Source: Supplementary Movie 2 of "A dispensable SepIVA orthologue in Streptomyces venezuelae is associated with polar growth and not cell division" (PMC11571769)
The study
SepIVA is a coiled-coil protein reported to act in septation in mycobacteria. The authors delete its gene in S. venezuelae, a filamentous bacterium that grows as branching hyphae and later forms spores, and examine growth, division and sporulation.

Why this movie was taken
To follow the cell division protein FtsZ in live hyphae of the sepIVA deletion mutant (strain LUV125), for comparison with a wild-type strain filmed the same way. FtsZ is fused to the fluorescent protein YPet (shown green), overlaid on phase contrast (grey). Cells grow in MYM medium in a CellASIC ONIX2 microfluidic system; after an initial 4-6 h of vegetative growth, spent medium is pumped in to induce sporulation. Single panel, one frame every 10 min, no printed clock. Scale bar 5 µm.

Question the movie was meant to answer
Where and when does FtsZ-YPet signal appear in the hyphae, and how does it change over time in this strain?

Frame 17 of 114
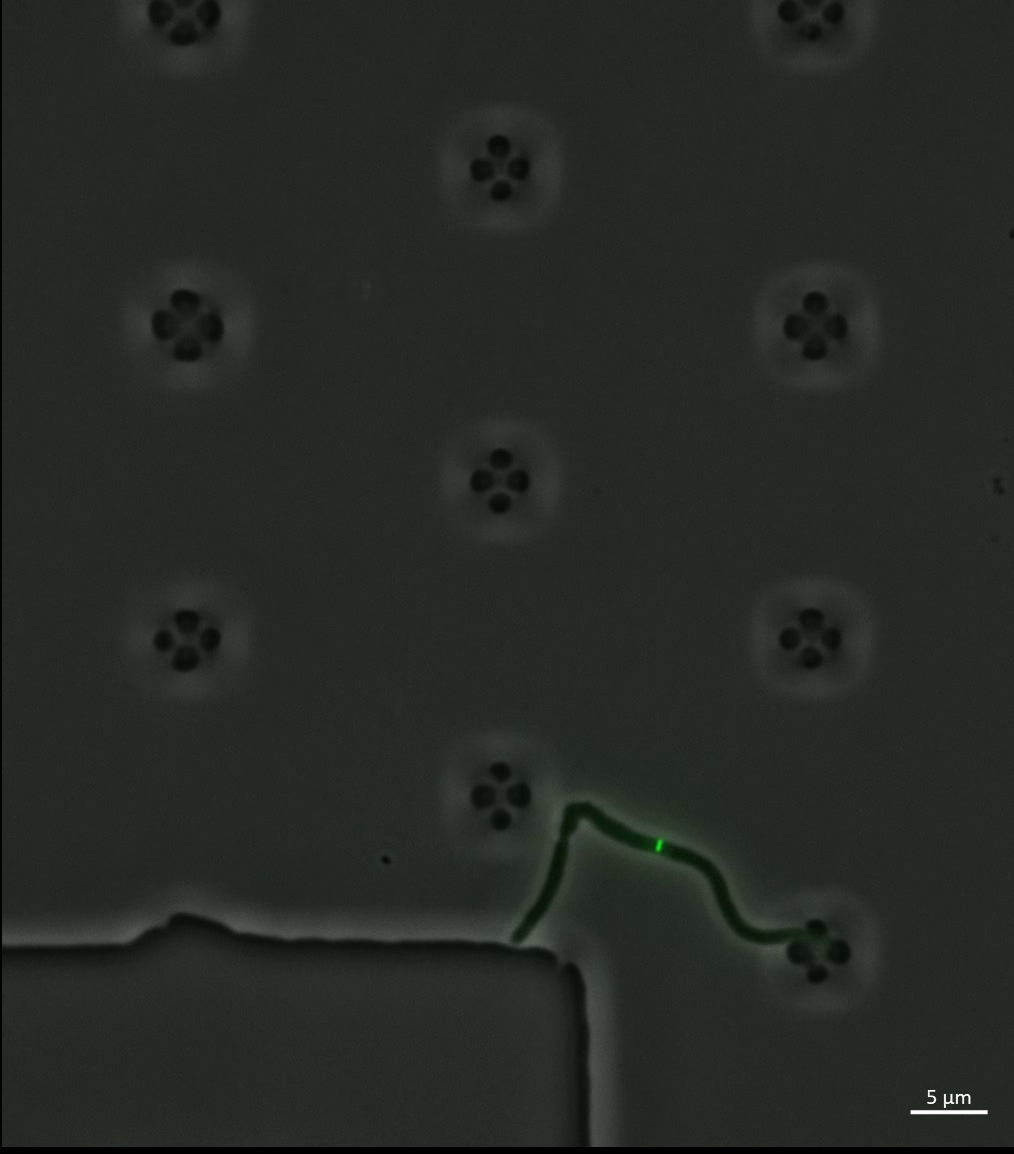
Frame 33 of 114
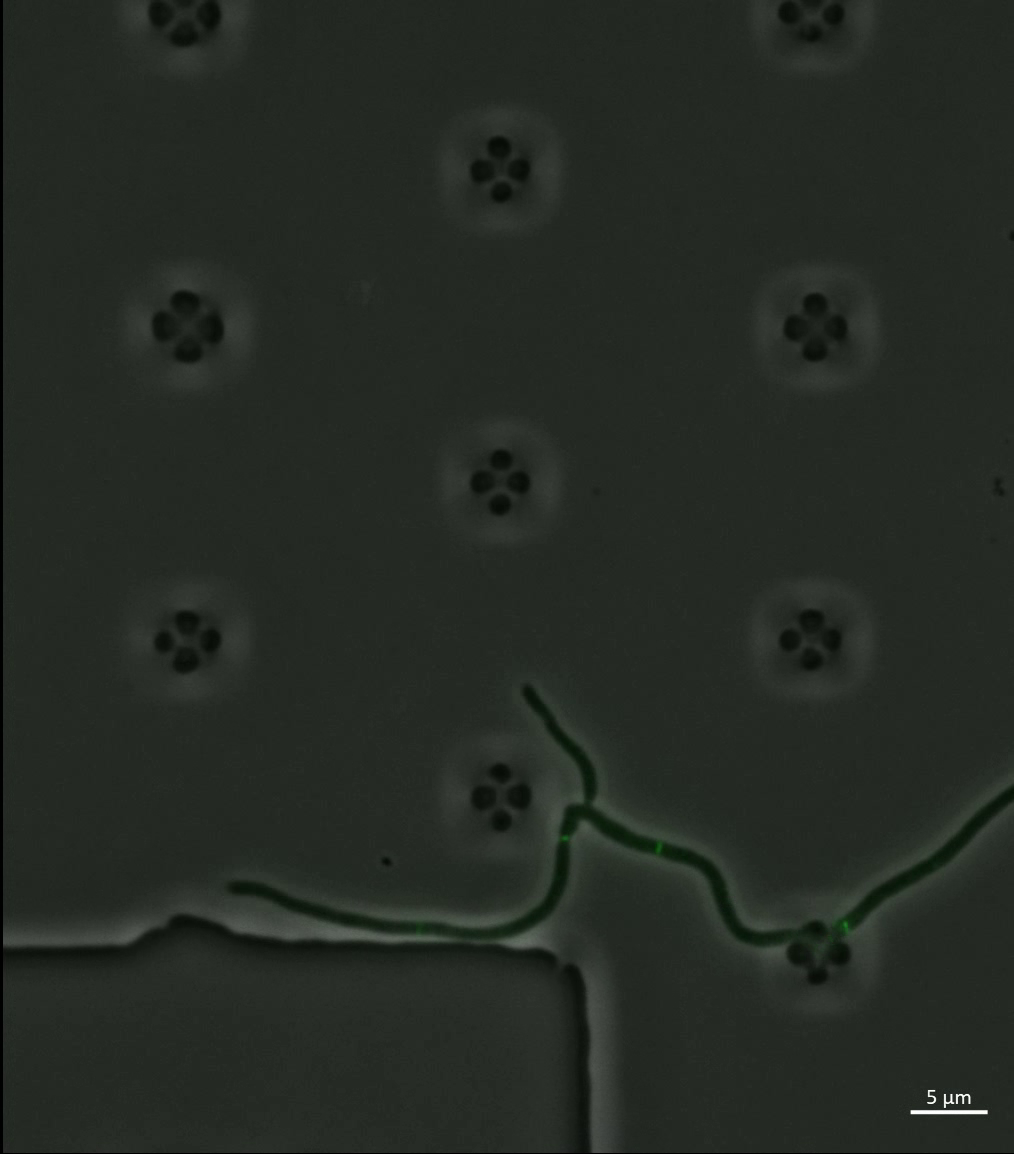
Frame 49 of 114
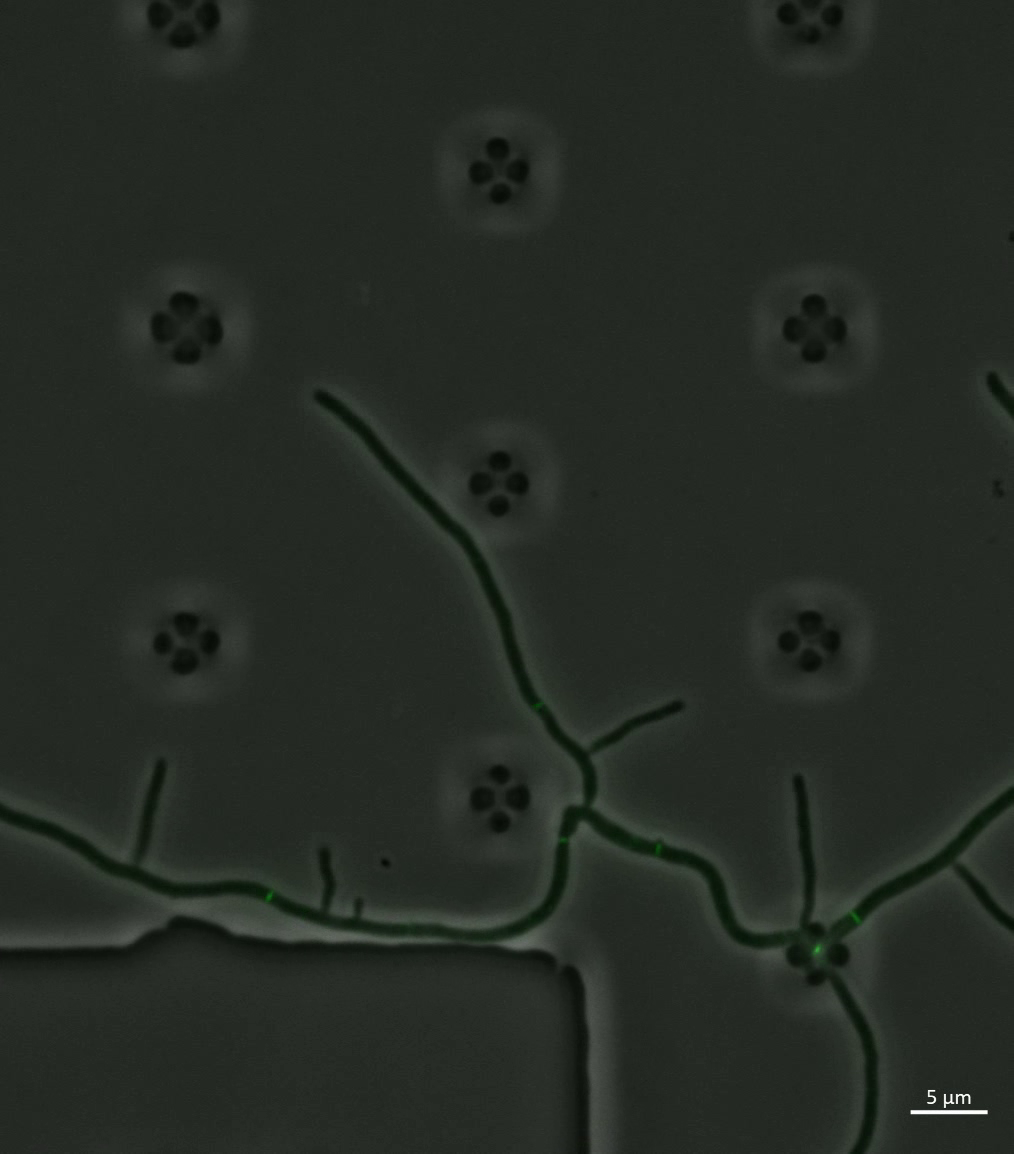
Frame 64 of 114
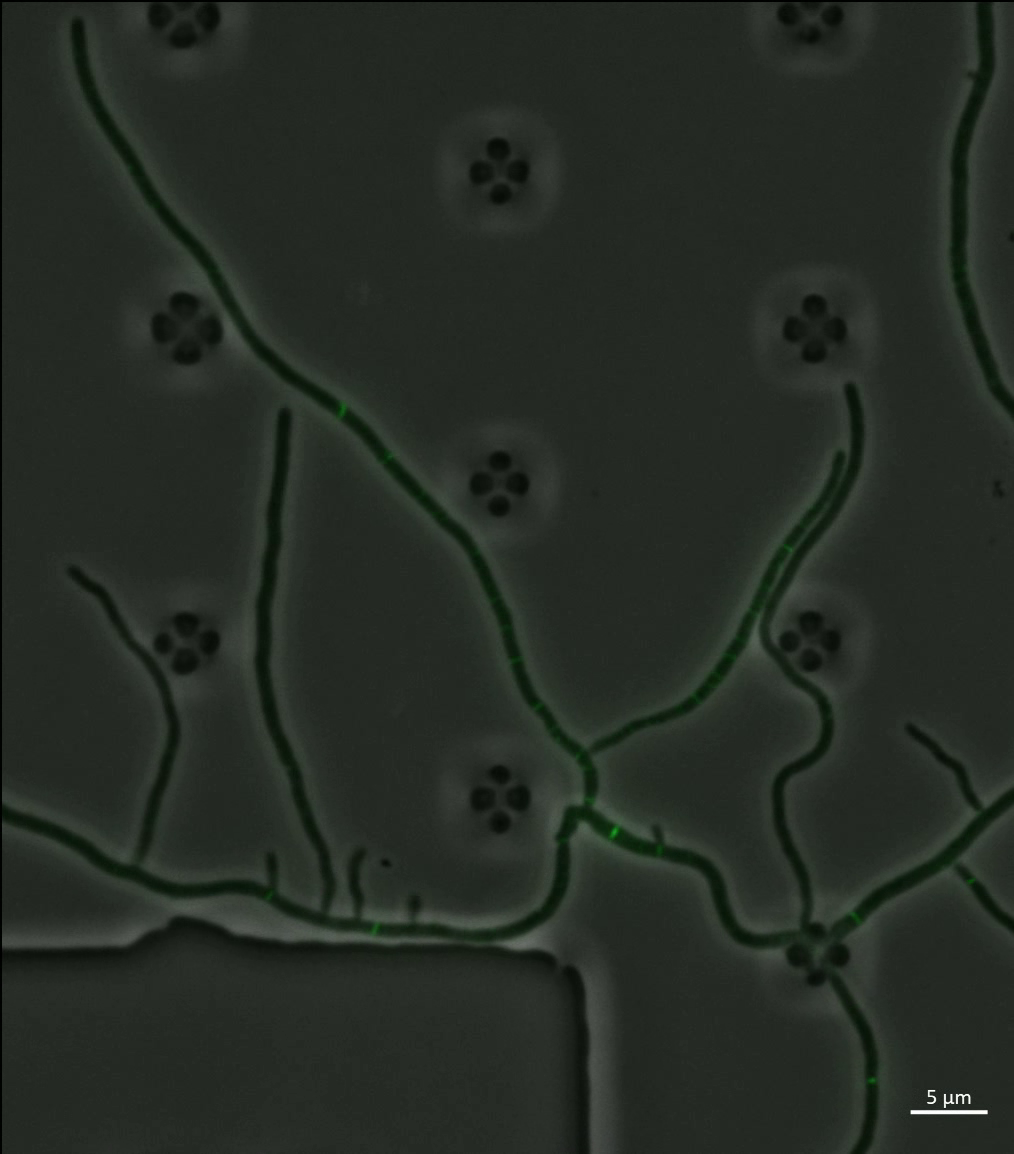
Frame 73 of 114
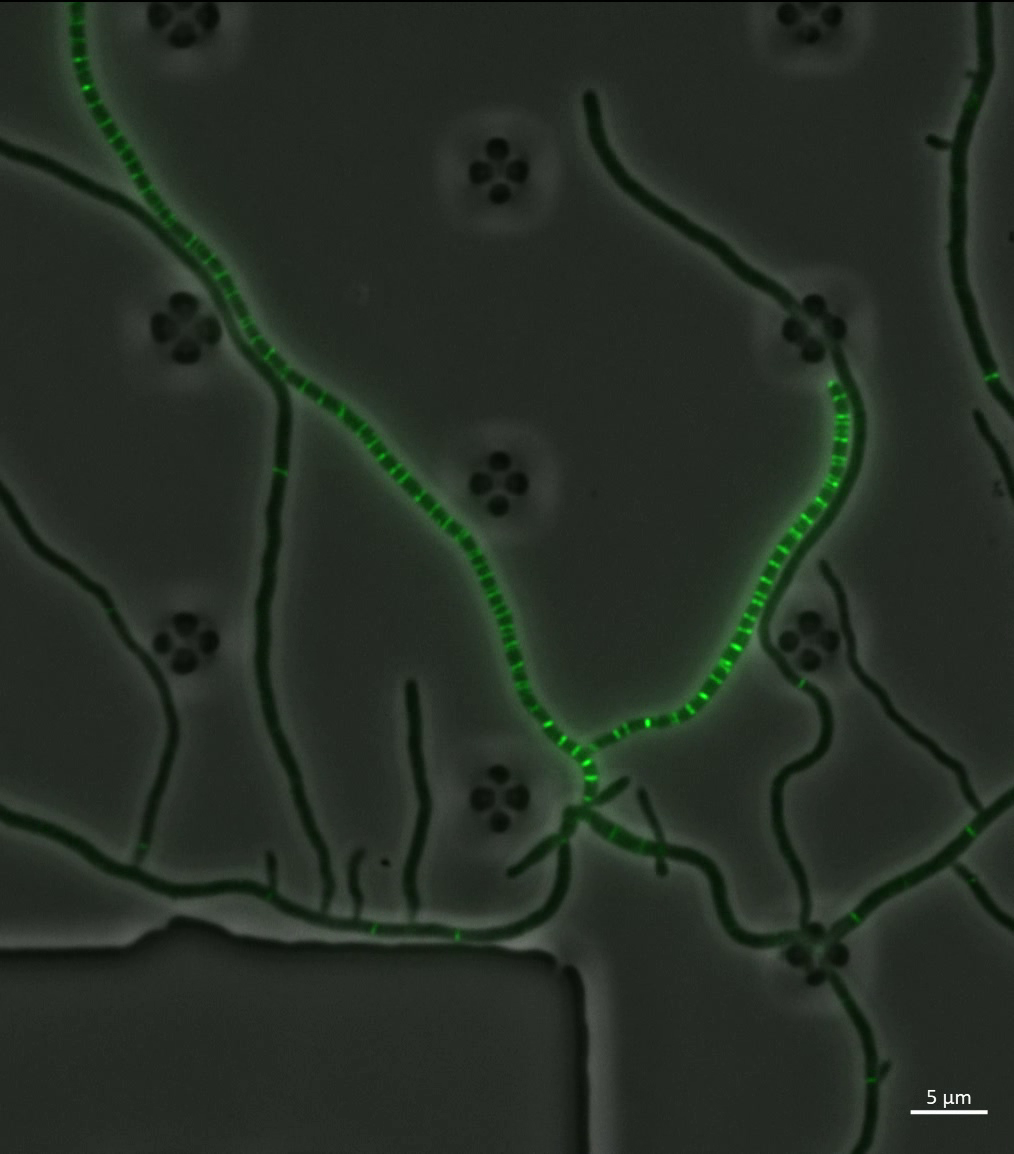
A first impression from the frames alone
Vegetative FtsZ band moves about 10 µm tipward in steps before settling. Seen: a faint band changes position in successive exposures while bends and buds hold still, then brightens and stops (the roughly 10 µm over 70 min comes from the notes). Inference: a treadmilling or turning-over FtsZ assembly may drift along the wall and commit late, so the cross-wall site would be set by where it stops. Established: FtsZ treadmills, but net travel of many cell widths by a ring-like structure is not the textbook picture. The companion movie reportedly shows shorter shifts, so this is probably not a mutant trait.

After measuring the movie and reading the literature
Bacterial division band slides before settling
In one growing Streptomyces filament, a band of the division protein FtsZ shifts about 10 micrometres toward the tip, brightens and then stops, an unusually long case of a movement that the source paper already reports in both wild type and mutant.

What cannot be settled comes first: with one picture per 10 min, no test here separates a single travelling FtsZ assembly from a relay of rings forming and dissolving in turn. Mechanism is therefore untested.

Streptomyces hyphae grow at their tips, so older wall, and a ring bound to it, would be expected to stay put. The first reader saw a faint band on the arm beside the chamber wall shift before brightening and stopping. That is in the pixels. The file writes each exposure twice, so frames 33-49 hold nine exposures. On a line fixed to the hypha the strongest band goes from 15.3 to 25.4 µm in seven intervals, seven of seven tipward, then stays. The fitted speed is about 1.5 µm per exposure. A ring in the same arm moves 0.13 µm in that time, which excludes drift and stretching. A start at frame 27 is not supported.

Counting narrows the claim. Of 30 fixed rings on five hyphal lines in two movies, 7 travelled at least 1.3 µm before fixing (3 of 16 here, 4 of 14 in the other FtsZ movie), 3 travelled at least 3 µm, and only this one exceeded 5 µm. Twenty-two showed 0.6 µm or less, though faint earlier signal would be missed. All 7 moved away from the line's origin; one other moved 0.94 µm back. So travel before fixing is a minority behaviour at this sampling, and 10 µm is a single case.

A mobile FtsZ assembly remains the better reading for this track: random placement would almost never give this order. Against it, weak signal stays at earlier sites, contrast does not rise at every step, and a second band in the same arm made one unlinked jump of 3.2 µm. Treadmilling is not tested. Nor is it shown that the stopping point chooses the cross-wall site; a site marked beforehand could equally stop the band.

The behaviour is already reported. The source paper says that vegetative FtsZ rings in wild type and mutant "visibly moved along hyphae before increasing in intensity and becoming fixed in position". Fig. 2D has stills only and the legends of Figs S1-S10 list no FtsZ tracks. Outside it, the SepX paper describes migrating FtsZ ring-like structures in S. venezuelae mutants lacking sepX. What is left as new is one measured long run and a small count, which would need many hyphae and fast imaging to matter.

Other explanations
1) A relay of separate rings that form and dissolve in place, each nearer the tip. About 22%. FOR: 10 min sampling and signal left at old sites; the second left-arm band jumps 3.2 µm, 14.6 to 17.8 µm, with no link. AGAINST: 7 of 7 ordered, similar steps. It shades into treadmilling.
2) Stage drift. Under 1%: a ring in the same arm moves 0.13 µm while the band moves 10.1 µm.
3) Wall stretching or growth carrying the ring. About 1%: fixed rings and branches stay put while the tip extends.
4) Repeated frames. Duplication is real but cannot create travel; it leaves the time scale uncertain by a factor of 2.
5) A mutant trait. About 3%: 4 of 14 fixed rings in the other FtsZ movie also travelled and the paper reports both strains. The 10 µm length is 1 hypha, and which movie is wild type was not settled.

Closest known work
PMC11571769 (source; passages opened): the same move, brighten and stop, in both strains; no numbers seen. This is the nearest.
PMC8748795 (SepX, S. venezuelae; passages opened): nearest outside the source. Vegetative FtsZ-YPet "ring-like structures that sporadically assembled and continued to migrate in growing hyphae" in the sepX dynB double mutant, said to be similar to the sepX mutant. Same movement; there it continues, here it ends in a fixed ring.
PMC7858058 (Noc, Bacillus subtilis; passages opened): part of FtsZ splits from a finished ring and migrates to the next site in the noc mutant.
PMC7968930 (SepH; passages opened): FtsZ-YPet kymographs of sporulation; no moving vegetative rings in the passages read.
PMC2625393 (passages opened): FtsZ foci joining into sporulation rings; no travel.
Sen 2019 and Schlimpert 2017 were not found by search and not opened.
Left as new: distance and speed of one long run, and the 7 of 30 count.

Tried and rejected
Automatic path tracing followed the chamber wall and was replaced by a hand-placed line. Tip position by thresholds was unreliable, so distance to the tip is not concluded. The early right-arm positions (11.96, 16.49, 19.22 µm) jump up to 4.5 µm and are not linked; only 19.2-22.5 µm over frames 27-35 counts. The second left-arm band is a single 3.2 µm jump and does not count as travel. A right-arm track that looked like a long run toward the base was linked for only 0.94 µm, so it is withdrawn as a long run. One of the 7 travelling rings (right arm, frames 5-9, 1.73 µm) is mostly one jump of 1.5 µm, and the short ones rest on two links.

